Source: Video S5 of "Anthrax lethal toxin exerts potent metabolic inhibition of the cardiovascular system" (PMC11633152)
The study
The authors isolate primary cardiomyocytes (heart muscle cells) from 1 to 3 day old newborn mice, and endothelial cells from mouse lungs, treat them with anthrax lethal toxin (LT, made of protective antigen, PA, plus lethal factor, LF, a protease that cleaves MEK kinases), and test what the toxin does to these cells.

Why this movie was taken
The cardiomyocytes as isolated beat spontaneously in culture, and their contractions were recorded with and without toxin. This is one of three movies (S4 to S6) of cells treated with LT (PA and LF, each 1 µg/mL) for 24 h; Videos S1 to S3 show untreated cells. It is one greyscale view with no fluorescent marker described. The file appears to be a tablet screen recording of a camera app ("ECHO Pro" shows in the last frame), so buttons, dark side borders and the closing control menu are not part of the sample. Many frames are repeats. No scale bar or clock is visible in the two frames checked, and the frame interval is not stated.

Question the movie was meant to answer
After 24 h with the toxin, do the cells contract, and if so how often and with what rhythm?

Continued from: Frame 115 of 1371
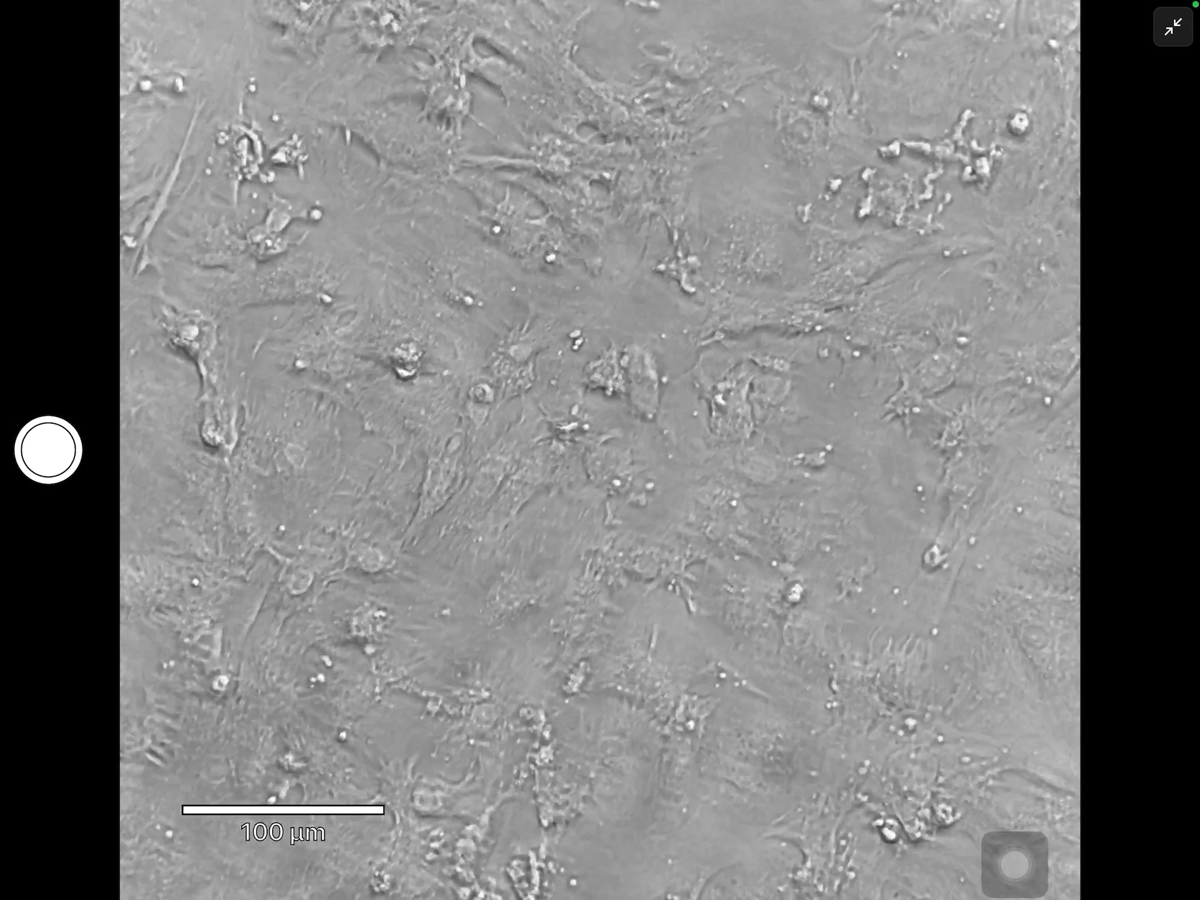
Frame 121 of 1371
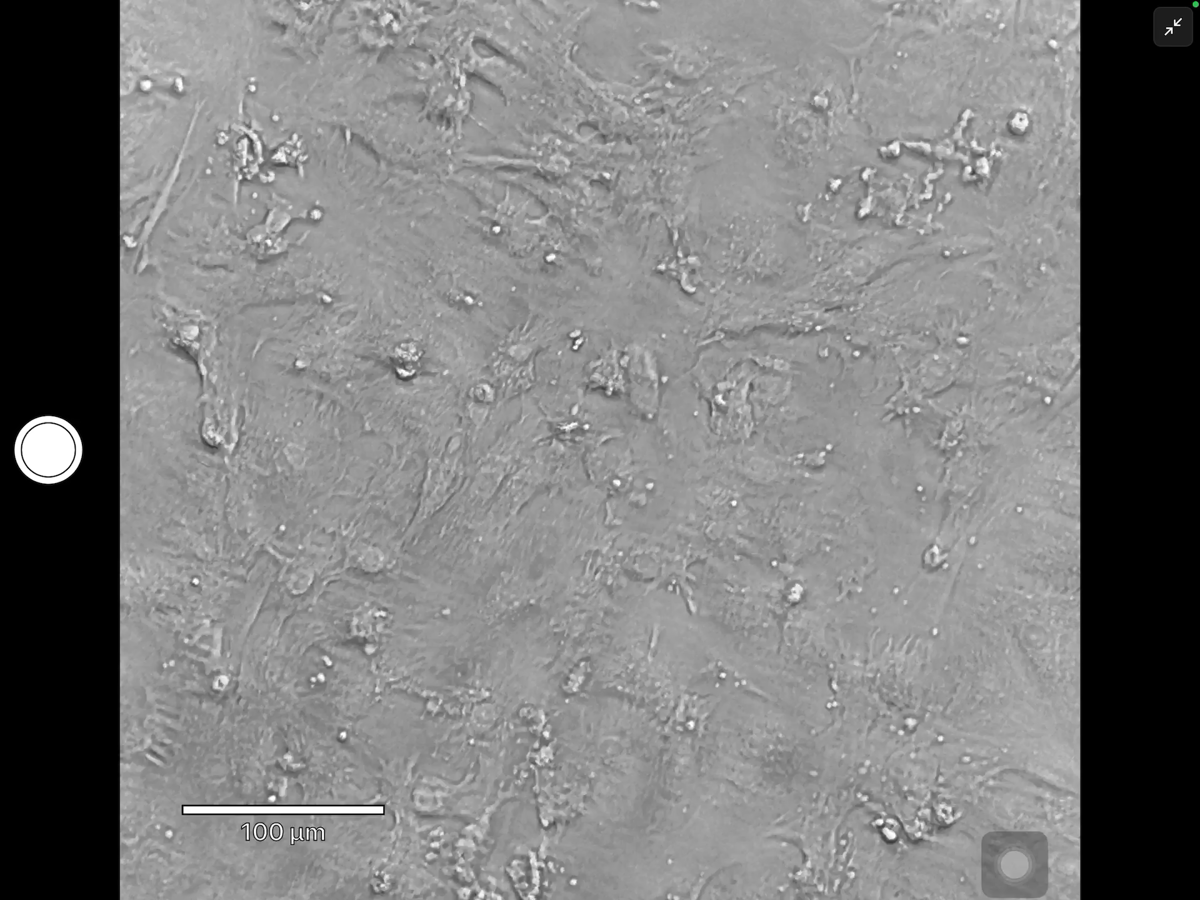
One small patch of the toxin-treated sheet probably starts to contract while the rest stays quiet. Beside a knobbly clump among the flat cells, the fine streaks and the clump's edge shift by up to about 0.7 µm by the end of these six frames, whereas the large clumps and smooth areas elsewhere move no more than about 0.25 µm. The video sharpens at the same moment, so a pull this small needs its recoil before it counts as a twitch.

If it is one, a single myocyte is shortening without recruiting its neighbours. A spontaneous calcium release from an overloaded sarcoplasmic reticulum could do that without a propagated action potential, and so could an action potential in a myocyte that is poorly coupled.

No shared beat has appeared in about 39 readable frames, or 1.3 s at the guessed 30 frames per second, still short enough to fall inside a pause. Fibroblasts in the sheet could hold weakly contracting myocytes in place, and LT need not be the reason for the stillness.

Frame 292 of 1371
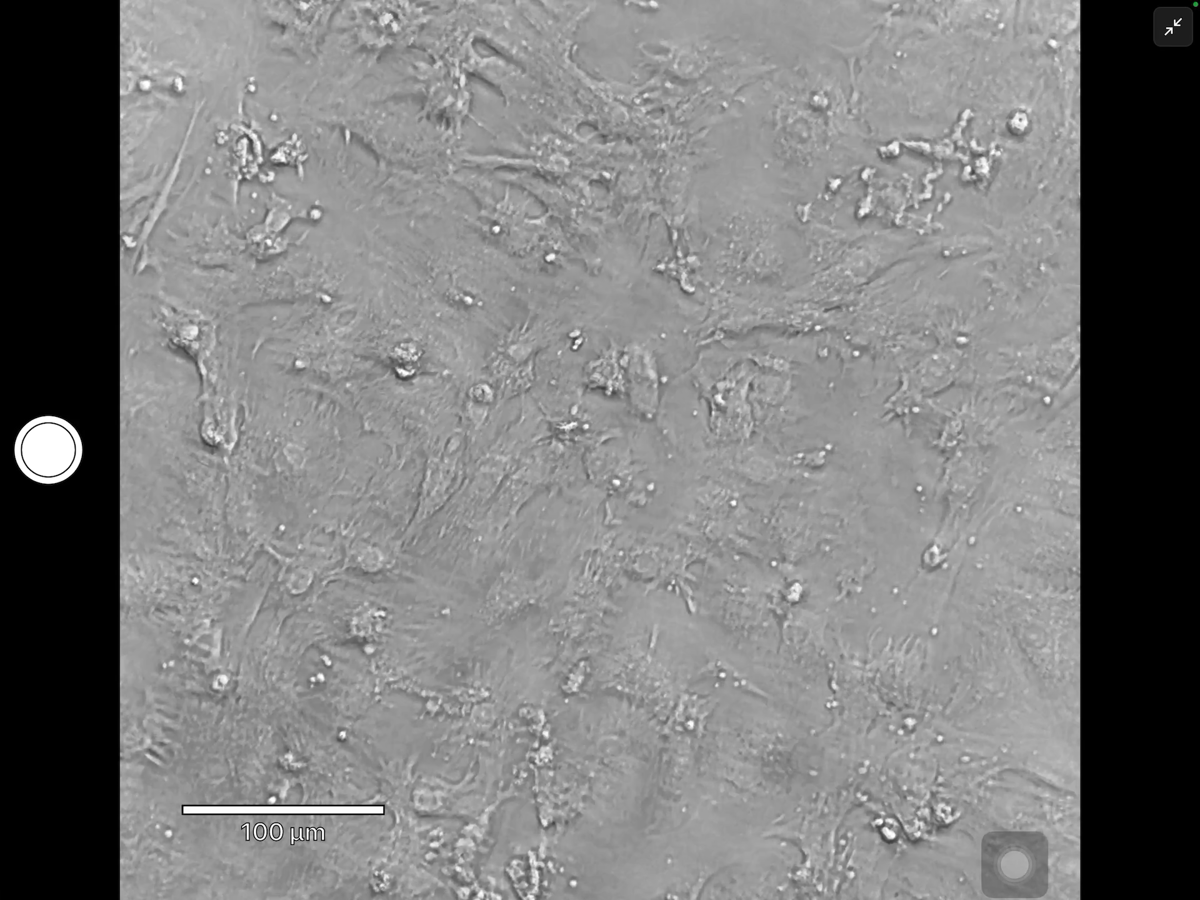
Single cells in the toxin-treated sheet twitch one after another, but the sheet as a whole does not beat. The patch that had begun to pull is back in place by about frame 130, so it was probably a twitch. About ten other small patches then shift by roughly 0.3 to 1 µm and recover, each over some 10 to 25 frames, in widely separated places and at different times. One is the streaky cell high in the field near frame 155; it starts to pull again as the interval ends.

Several patches are drawn first one way and then the other, as expected if a band of contraction passes along a cell. That fits a spontaneous calcium wave: calcium leaves the sarcoplasmic reticulum at one point, triggers release next door and spreads inside the cell. Spontaneous release of this kind is known in heart muscle alongside release triggered by action potentials (PMC6062622). Local firing in poorly coupled cells could look similar, and calcium is not imaged.

The myofibrils and calcium release therefore work in scattered cells after 24 h of LT, while no shared excitation crosses the sheet for about 5.7 s at the guessed 30 frames per second. Untreated neonatal mouse cultures can also pause for several seconds (PMC9541716), so this quiet alone does not show an effect of LT.

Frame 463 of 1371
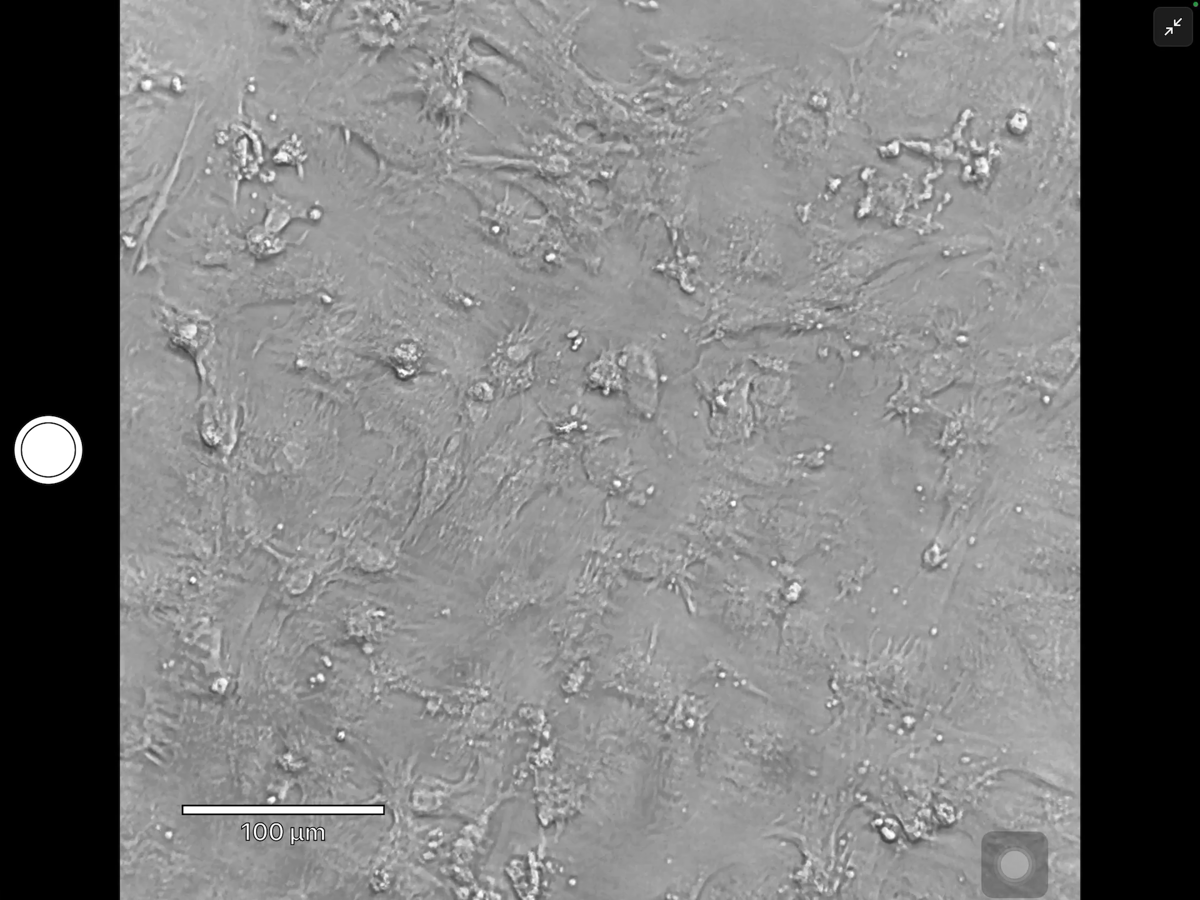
The toxin-treated sheet begins to beat as a unit. After a few more single-cell twitches, patches all over the field contract together at about frame 331: within three frames about a fifth of the view has moved by more than 0.5 µm, and the strongest spots by 1 to 1.5 µm. The patches move in different directions and the large clumps stay fixed, so cells are shortening and the stage is not moving. The sheet relaxes in about 15 frames, contracts again near frame 356, then pauses for about 64 frames (2.1 s at the guessed 30 frames per second). Beats follow near frames 420 and 443, and frame 463 catches the next one close to its peak.

Such wide, simultaneous onset points to an action potential spreading through gap junctions, with calcium entry and release in each myocyte it reaches. Excitability, coupling, cross-bridge force and calcium removal must therefore still work in many cells after 24 h of LT.

During the pause scattered patches twitch out of step, and the streaky cell swings past its rest position. These could be after-contractions from spontaneous calcium release once the stores have been refilled by the two beats. The long gap makes this start irregular: two beats, a pause, then a run.

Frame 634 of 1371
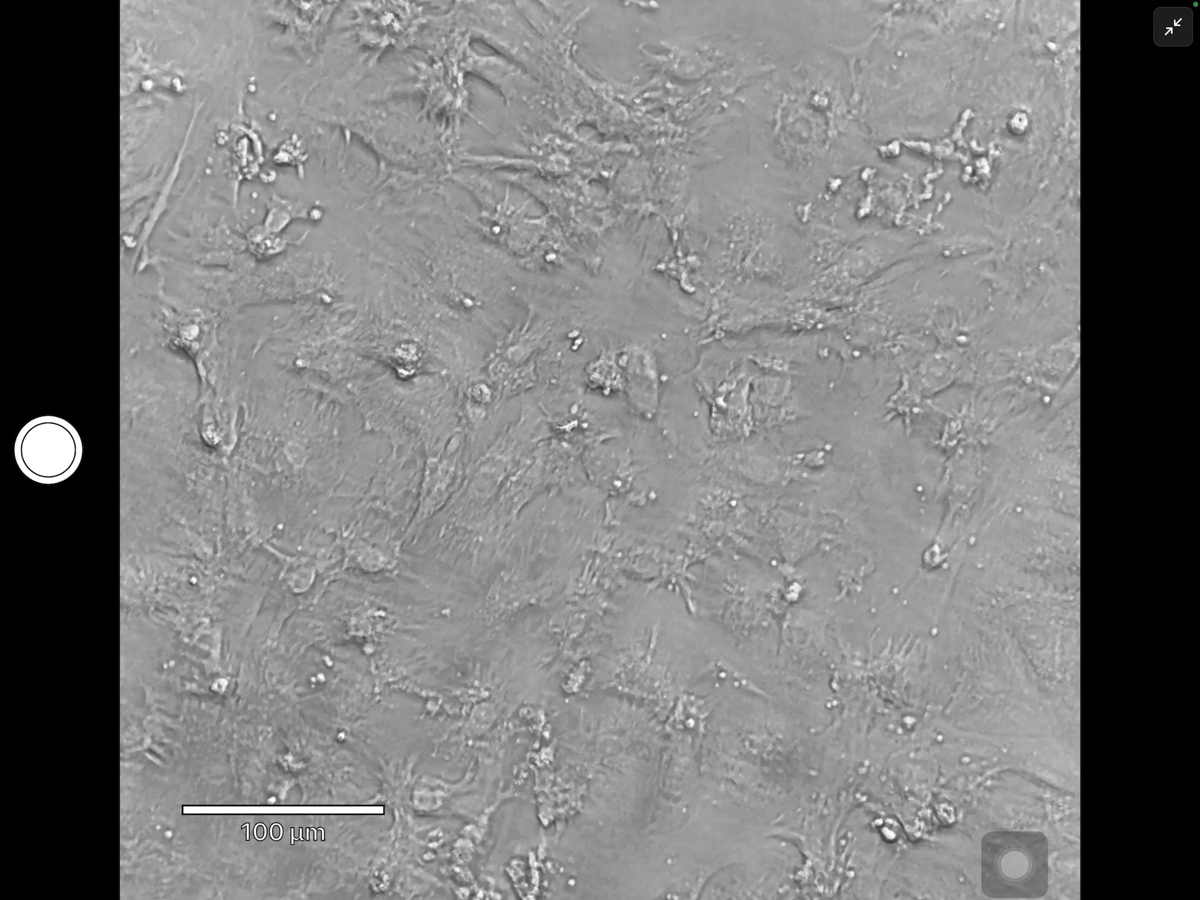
The toxin-treated sheet now beats continuously and quite regularly. Nine further contractions follow the one caught near frame 465, spaced 18 to 19 frames apart, or about 95 per minute if the recording runs at the guessed 30 frames per second. Each again moves about a fifth of the field by more than 0.5 µm at nearly the same moment, and frame 634 falls at the peak of one.

Such even spacing suggests that one pacemaking site, or one dominant group of cells, now captures the rest through gap junctions. The scattered single-cell twitches are no longer distinct, probably because each shared action potential resets the calcium stores before they can release on their own.

The cells do not return fully to their resting shape between beats: about a quarter of the displacement remains when the next contraction starts. At this pace there may be too little time for SERCA and the sodium-calcium exchanger to bring calcium right down, although slow drift of the view could add to it. In adult mouse myocytes LT prolonged relaxation at higher doses (PMC2954163), but untreated myocytes beating this fast may also relax incompletely.

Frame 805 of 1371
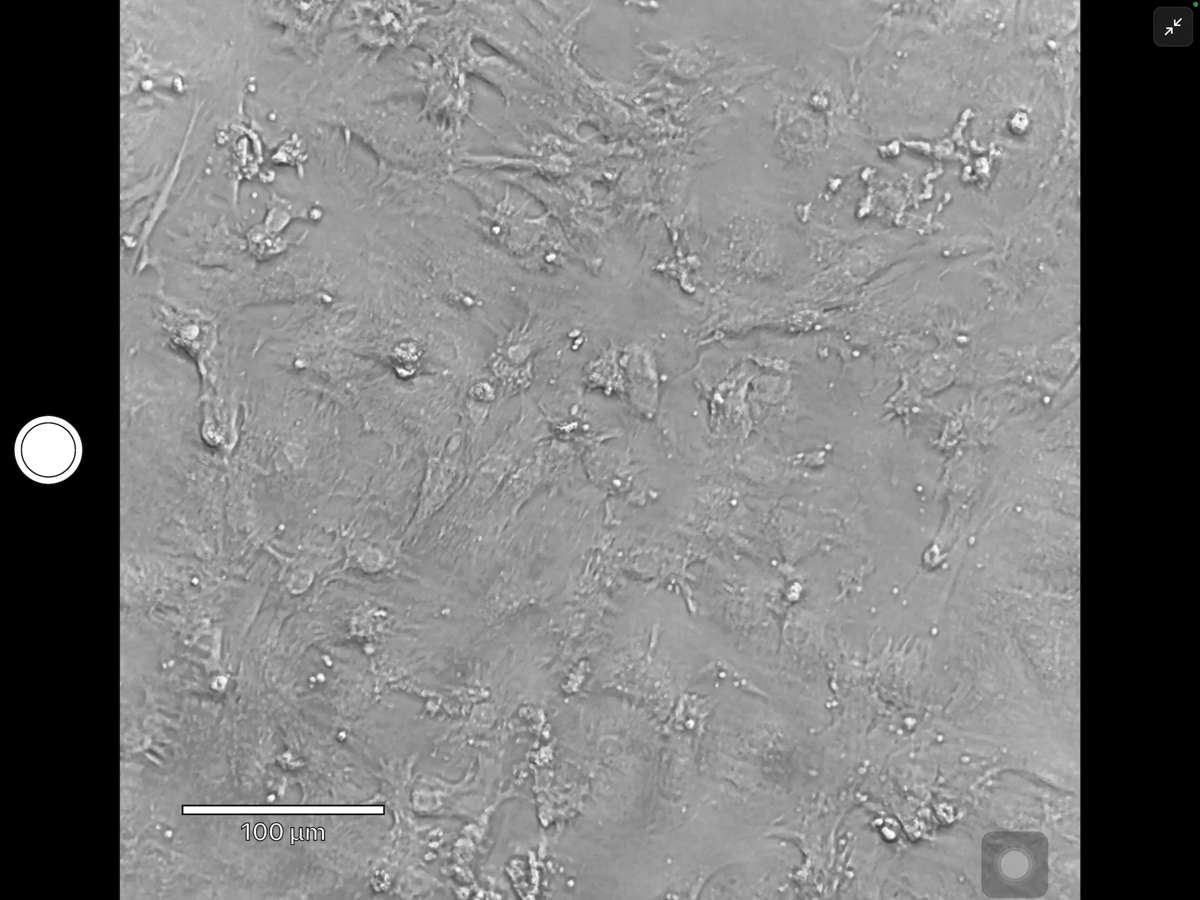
The toxin-treated sheet keeps beating in a steady rhythm that is beginning to slow. Eight contractions occur in this interval at a mean spacing of about 20.5 frames (range 19 to 21.5), compared with 18 to 19 just before; at the guessed 30 frames per second that is a fall from about 95 to 88 per minute. The area recruited stays at about a fifth of the field, so cells are not visibly dropping out of the beat. Frame 805 falls in the relaxed phase, when the sheet looks still.

A rate that drifts down while amplitude holds points to the pacemaking cells rather than to the myofibrils. Once rapid firing has begun, sodium loading and the pump current that removes it, or calcium-dependent changes in membrane currents, can make each later depolarisation reach threshold more slowly. Cooling on the microscope stage would do the same, so LT need not be the cause.

Other work on adult mouse myocytes found weaker and slower shortening after LT (PMC2954163). Here shortening stays about the same from beat to beat, but its absolute force cannot be judged without matched untreated cells.

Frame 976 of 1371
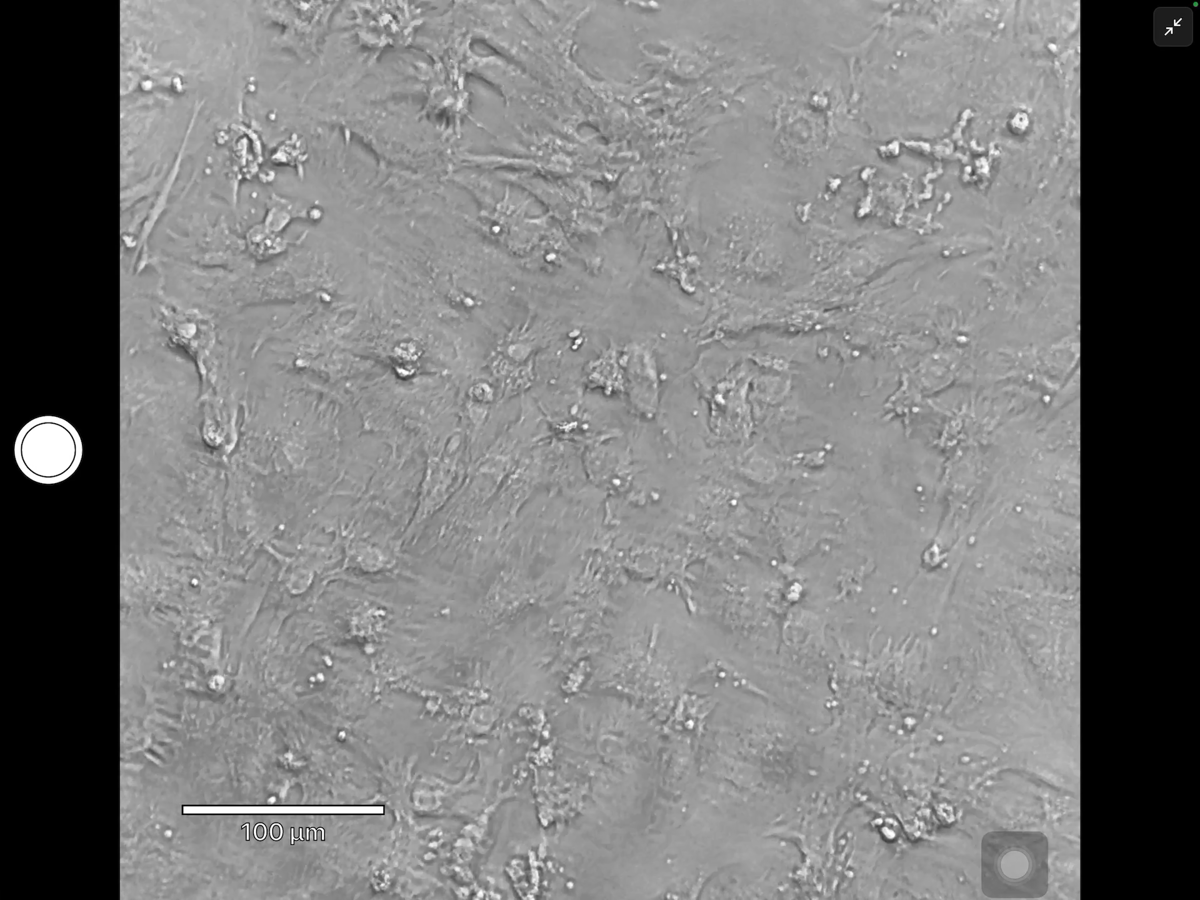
The toxin-treated sheet goes on beating, still regularly and a little more slowly. Eight contractions come about 21 frames apart (20 to 22), or some 85 per minute at the guessed frame rate, and none is skipped. Frame 976 falls late in relaxation.

The streaky cell high in the field moves out of step with the rest. It is pulled about 1.5 µm one way at the sheet's peak, then about 1 µm past the middle in the opposite direction some 10 to 12 frames later, roughly half a cycle. It swung that second way alone during the early quiet and after the second beat, so the late swing is probably a contraction of its own, not just elastic recoil. A poorly coupled neighbour excited late, or a calcium wave set off by each beat, could cause it.

Most patches nonetheless reach their largest displacement within about six frames of one another. Coupling therefore holds across most of the visible sheet, with local delays. The clumps and the smooth areas barely move, and may be dead material or non-beating cells such as fibroblasts.

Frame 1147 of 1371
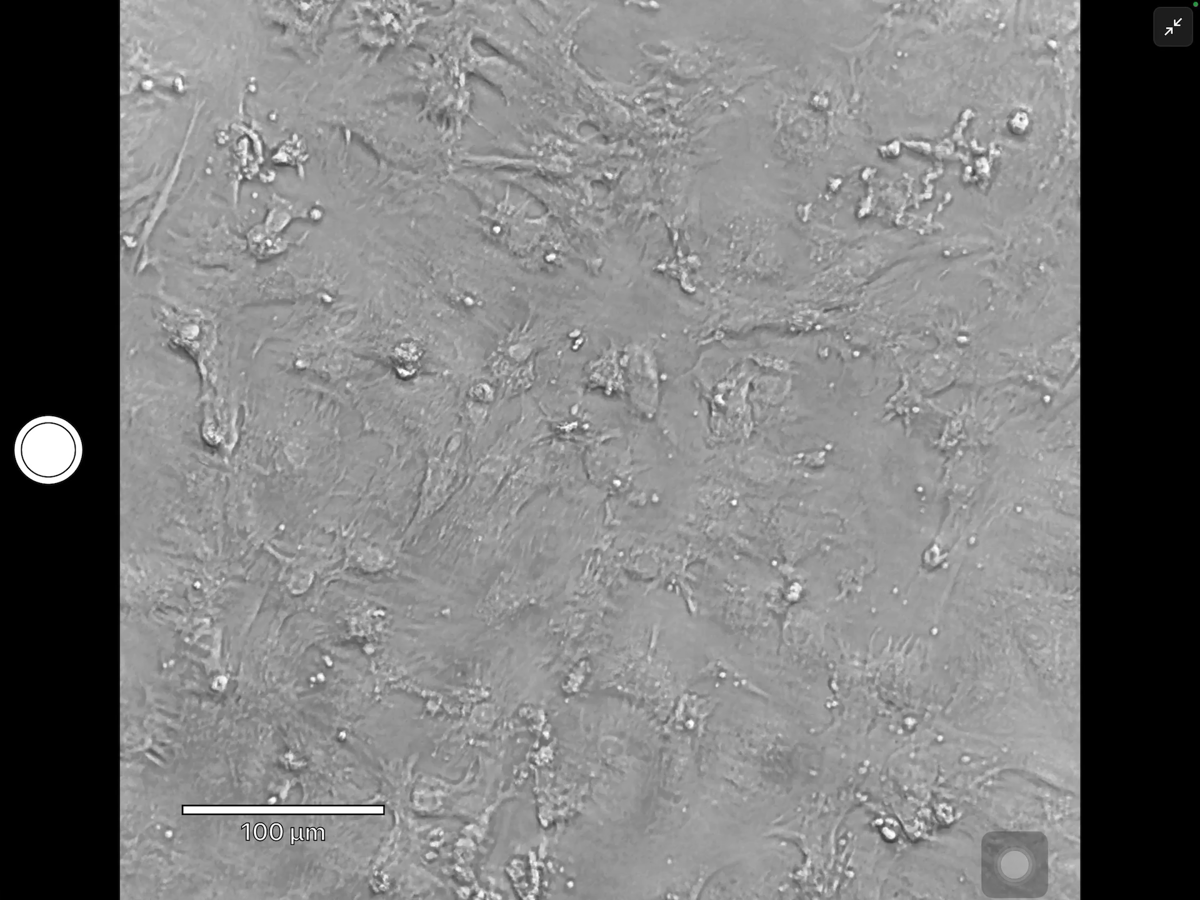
The toxin-treated sheet is still beating as one, with a slower and slightly less even rhythm. Eight contractions occur, spaced on average about 22 frames apart, or about 80 to 85 per minute at the guessed 30 frames per second. The first spacings stay close to 21 frames; then they vary between about 19 and 24. The share of the field that moves is unchanged. Frame 1147 falls in relaxation, when the streaky cell is drawn out by its late, opposite swing.

The small changes from beat to beat could arise in the pacemaker, where few channels and variable calcium release make the time to threshold fluctuate, or from a shift in the site that fires first. In untreated neonatal mouse cultures the leading site switches often and intervals fluctuate (PMC9541716), so this much variation is not a sign of LT by itself.

Continued recruitment of the same area means that enough gap-junction coupling and contractile force persist to carry every beat. The movement therefore rules out complete arrest after a day of toxin.

